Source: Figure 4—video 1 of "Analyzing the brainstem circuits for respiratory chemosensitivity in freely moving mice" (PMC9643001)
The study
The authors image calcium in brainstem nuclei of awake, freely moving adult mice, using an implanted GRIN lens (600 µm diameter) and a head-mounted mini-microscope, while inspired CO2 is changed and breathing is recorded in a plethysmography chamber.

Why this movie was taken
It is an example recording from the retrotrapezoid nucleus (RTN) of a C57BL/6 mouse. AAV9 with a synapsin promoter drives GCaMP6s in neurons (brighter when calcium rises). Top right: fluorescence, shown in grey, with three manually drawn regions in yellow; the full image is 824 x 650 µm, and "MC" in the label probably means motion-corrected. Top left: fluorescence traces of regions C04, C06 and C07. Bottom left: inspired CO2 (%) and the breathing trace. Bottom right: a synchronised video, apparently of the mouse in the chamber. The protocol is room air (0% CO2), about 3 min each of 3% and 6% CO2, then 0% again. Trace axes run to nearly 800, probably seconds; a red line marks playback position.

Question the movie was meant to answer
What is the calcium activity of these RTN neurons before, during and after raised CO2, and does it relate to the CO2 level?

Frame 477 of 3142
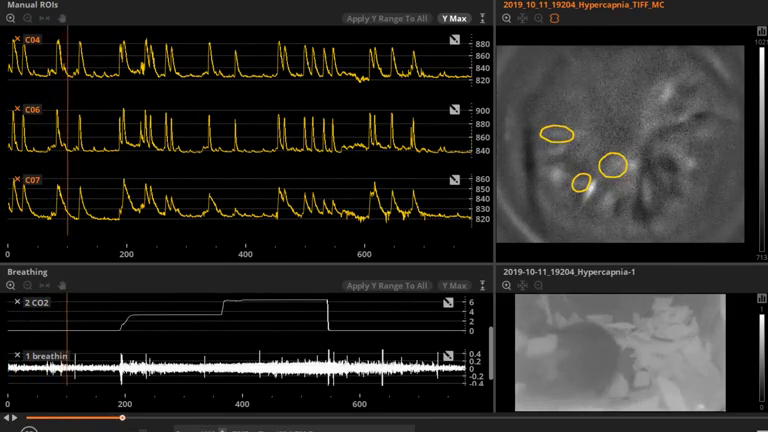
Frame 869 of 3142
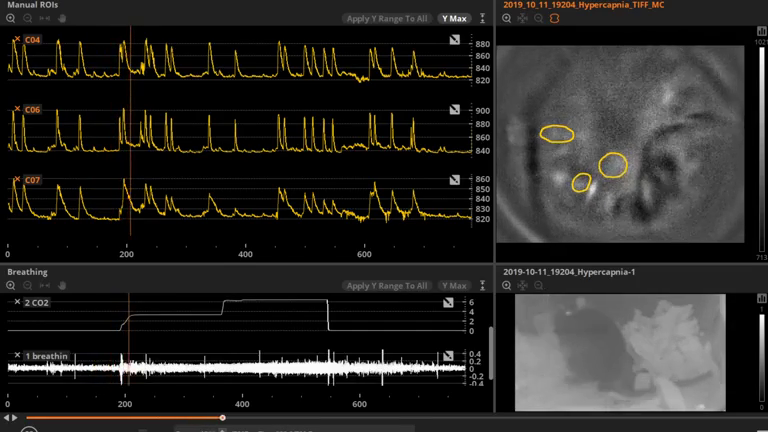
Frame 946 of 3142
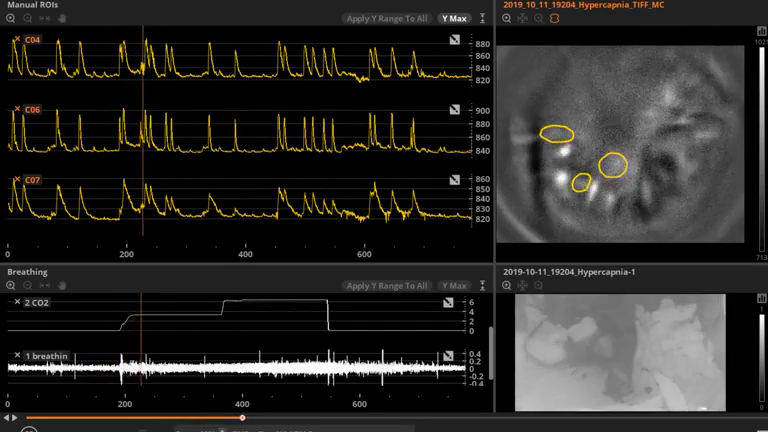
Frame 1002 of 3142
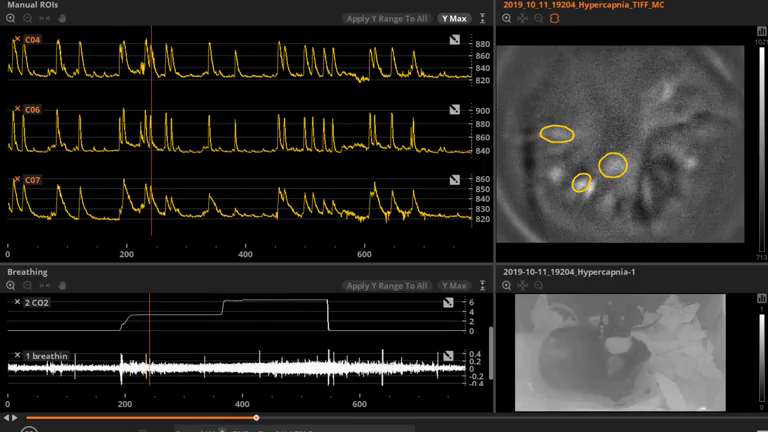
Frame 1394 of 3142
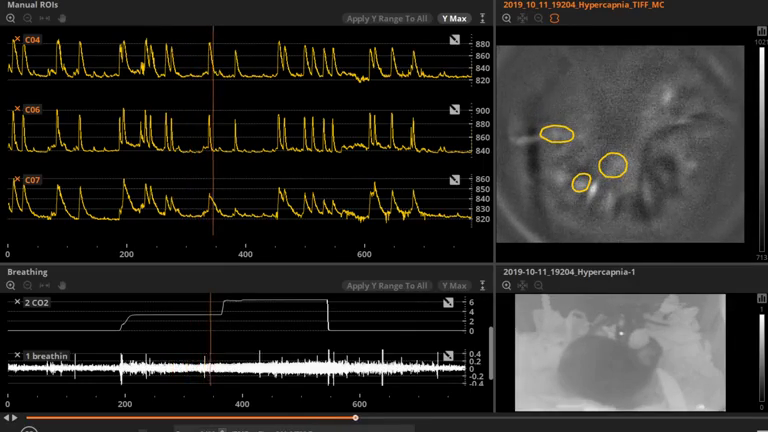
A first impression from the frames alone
Bursts could belong to a sigh, sniff or orofacial programme rather than to chemosensing. Seen: the three cells and a distant neuron flare together in brief all-or-none-looking events, about one per minute in room air and just over two per minute in CO2. Many occur in a nearly motionless mouse, and there is no sustained rise with CO2. Large breathing excursions lie between paired bursts near 194 and 235 s, but other bursts (608, 617 s) have no obvious matching excursion at this scale. Known: some RTN/parafacial neurons expressing Nmb or Grp drive sighs, sighs recur intermittently, and hypercapnia makes them more frequent. Facial motoneurons lie next to the RTN, so a synapsin promoter could also label cells tied to whisking, blinking or swallowing. Inference: the modest rate increase with CO2 could be a rise in such discrete motor events, which a whole-trial breathing plot hides.

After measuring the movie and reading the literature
Shared brainstem bursts lack one-to-one large breaths
In one recording from a freely moving mouse, a group of brainstem neurons flares together about twice a minute, and 11 of the 21 flares that could be tested had no visible large breath in the 7 seconds before them, so they are not a simple sigh signal, although a looser link to large breaths or to facial movement is not ruled out.

What could not be tested comes first. Breath-by-breath sighs, swallows, facial movement, arousal and cell identity are beyond this movie, because one column of the breathing trace covers about 1.7 s and the chamber video does not resolve the face. The orofacial half of the first reader's idea is therefore untested.

The bursts are real in this one recording. Of 23 testable events, C04 rose in 23, C06 and C07 in 22, and a distant unoutlined cell in 18. Four other bright sites were not locked. One of three blank patches rose slightly (p=0.028), so some scattered light is likely. Only C06 looks near all-or-none.

The rates are 1.56 per minute in room air, 2.46 in 3% CO2, 1.98 in 6% and 1.57 in recovery. Thirteen of 24 bursts fall in CO2 (p=0.42), so there is no significant rise to explain. Seven of 24 bursts occur in a still mouse. Bursts favour active periods by circular shift (p=0.009) but not by local jitter (p=0.27).

Do large breaths accompany the bursts? Where the trace is unobstructed, 8 of 21 bursts have a large excursion within 5 s (p=0.11), against 8 of 10 for sniff cell C10 in Figure 3-video 1. A second sniff cell, C08, failed the same test (p=0.18), so the method can miss real coupling. Against my first reading, excursions precede bursts by up to 7 s more often than chance: 10 of 21, against 21% expected (p=0.0045), and 5 of 11 after merging doublets (p=0.031). I chose this window after looking. Eleven of 21 bursts still have no preceding excursion. A one-to-one sigh or sniff code is thus unlikely; a looser lagged link to large breaths or movement is not excluded.

Figure 2-video 2 is the same recording. Two of its four 'adapting' cells, C17 and C27, carry the bursts; C11 and C08 do not. I claim overlap for those two cells only. No independent movie repeats it. A second session of the mouse, seen only as a figure, also shows shared bursts, and the GFP control shows none by eye.

The source paper plots these traces as tonic, reports no sigh-related neurons and discusses sniffing and the facial nucleus. Left over are the shared timing across two labels and the absent one-to-one breath match. A spontaneous coupled ensemble is my best guess (45%), inferred and not shown. Raw plethysmography with face video would decide.

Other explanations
1) One-to-one sigh or sniff: about 5%. For: 8/21 and the lagged link. Against: 11/21 bursts have no excursion in the 7 s before; still-period excursions at 429 and 732 s are not followed by a burst; VE is flat at the bursts at 9 and 26 s; doublets 7-18 s apart versus a sigh refractory of roughly 23-61 s in anaesthetised mice (different state).
2) Loose link: bursts follow a large breath or movement by seconds: about 20%, raised after a check. For: 10/21 vs 21%, p=0.0045; bouts 5/11, p=0.031; 11/19 excursions followed. Against: window post hoc; +/-5 s not significant; large excursions are partly movement artefact by the authors' account.
3) Unseen orofacial act (swallow, whisk, blink, chew): about 15%. For: 9/132 transduced cells ChAT+. Untested: no face view or EMG.
4) Indicator-induced synchrony: about 10%. For: hippocampal precedent. Against: not seen there in neocortex; virus diluted 1:10. Untested here: travel, because kept frames are 1.6 s apart.
5) Optical blur or crosstalk explaining all cells: about 5%. For: Null1 p=0.028. Against: 4 intervening or nearby bright sites not locked; C04/C07 decay slower than C06.

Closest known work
Nearest: PMC9643001 (opened, the source), which plots the same bursts as 'tonic' and reports no sigh-related neurons. What is left as new is only the measured shared timing across T and 2 of 4 EA cells in one recording, and the failed one-to-one breath match. PMC12187131 (opened in part): parafacial NMB/GRP stimulation evokes sighs, anaesthetised, no recording of such cells. PMC11265795 (opened in part): synapsin-AAV GCaMP microwaves in hippocampus. Abstract only: PMC5604087 (epileptiform events in GCaMP6 transgenic cortex, >0.1 Hz), PMC10105963 (synchronised inspiratory bursts in neonatal medulla).

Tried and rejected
Tests that could not be run: breath-by-breath sigh, sniff or swallow detection (one pixel column is about 1.7 s), face or EMG, arousal state, cell identity, travel of the burst between frames. First axis scale was wrong by about 2.5%, corrected in a check. First C06 region misplaced, replaced in a check. Automatic peaks were disturbed by panel labels; peaks read from the enlarged trace. The WBP test of a check included bursts before 85 s, where the label hides upward excursions; a check excludes them, and the lagged link became somewhat stronger (bouts p 0.058 to 0.031). Circular shifts are confounded by active epochs, so jitter of 10-40 s was preferred. C06 width by CO2: inconclusive. Excursion at 193 s is near bursts at 188 and 195 s but also at the CO2 switch and movement onset.

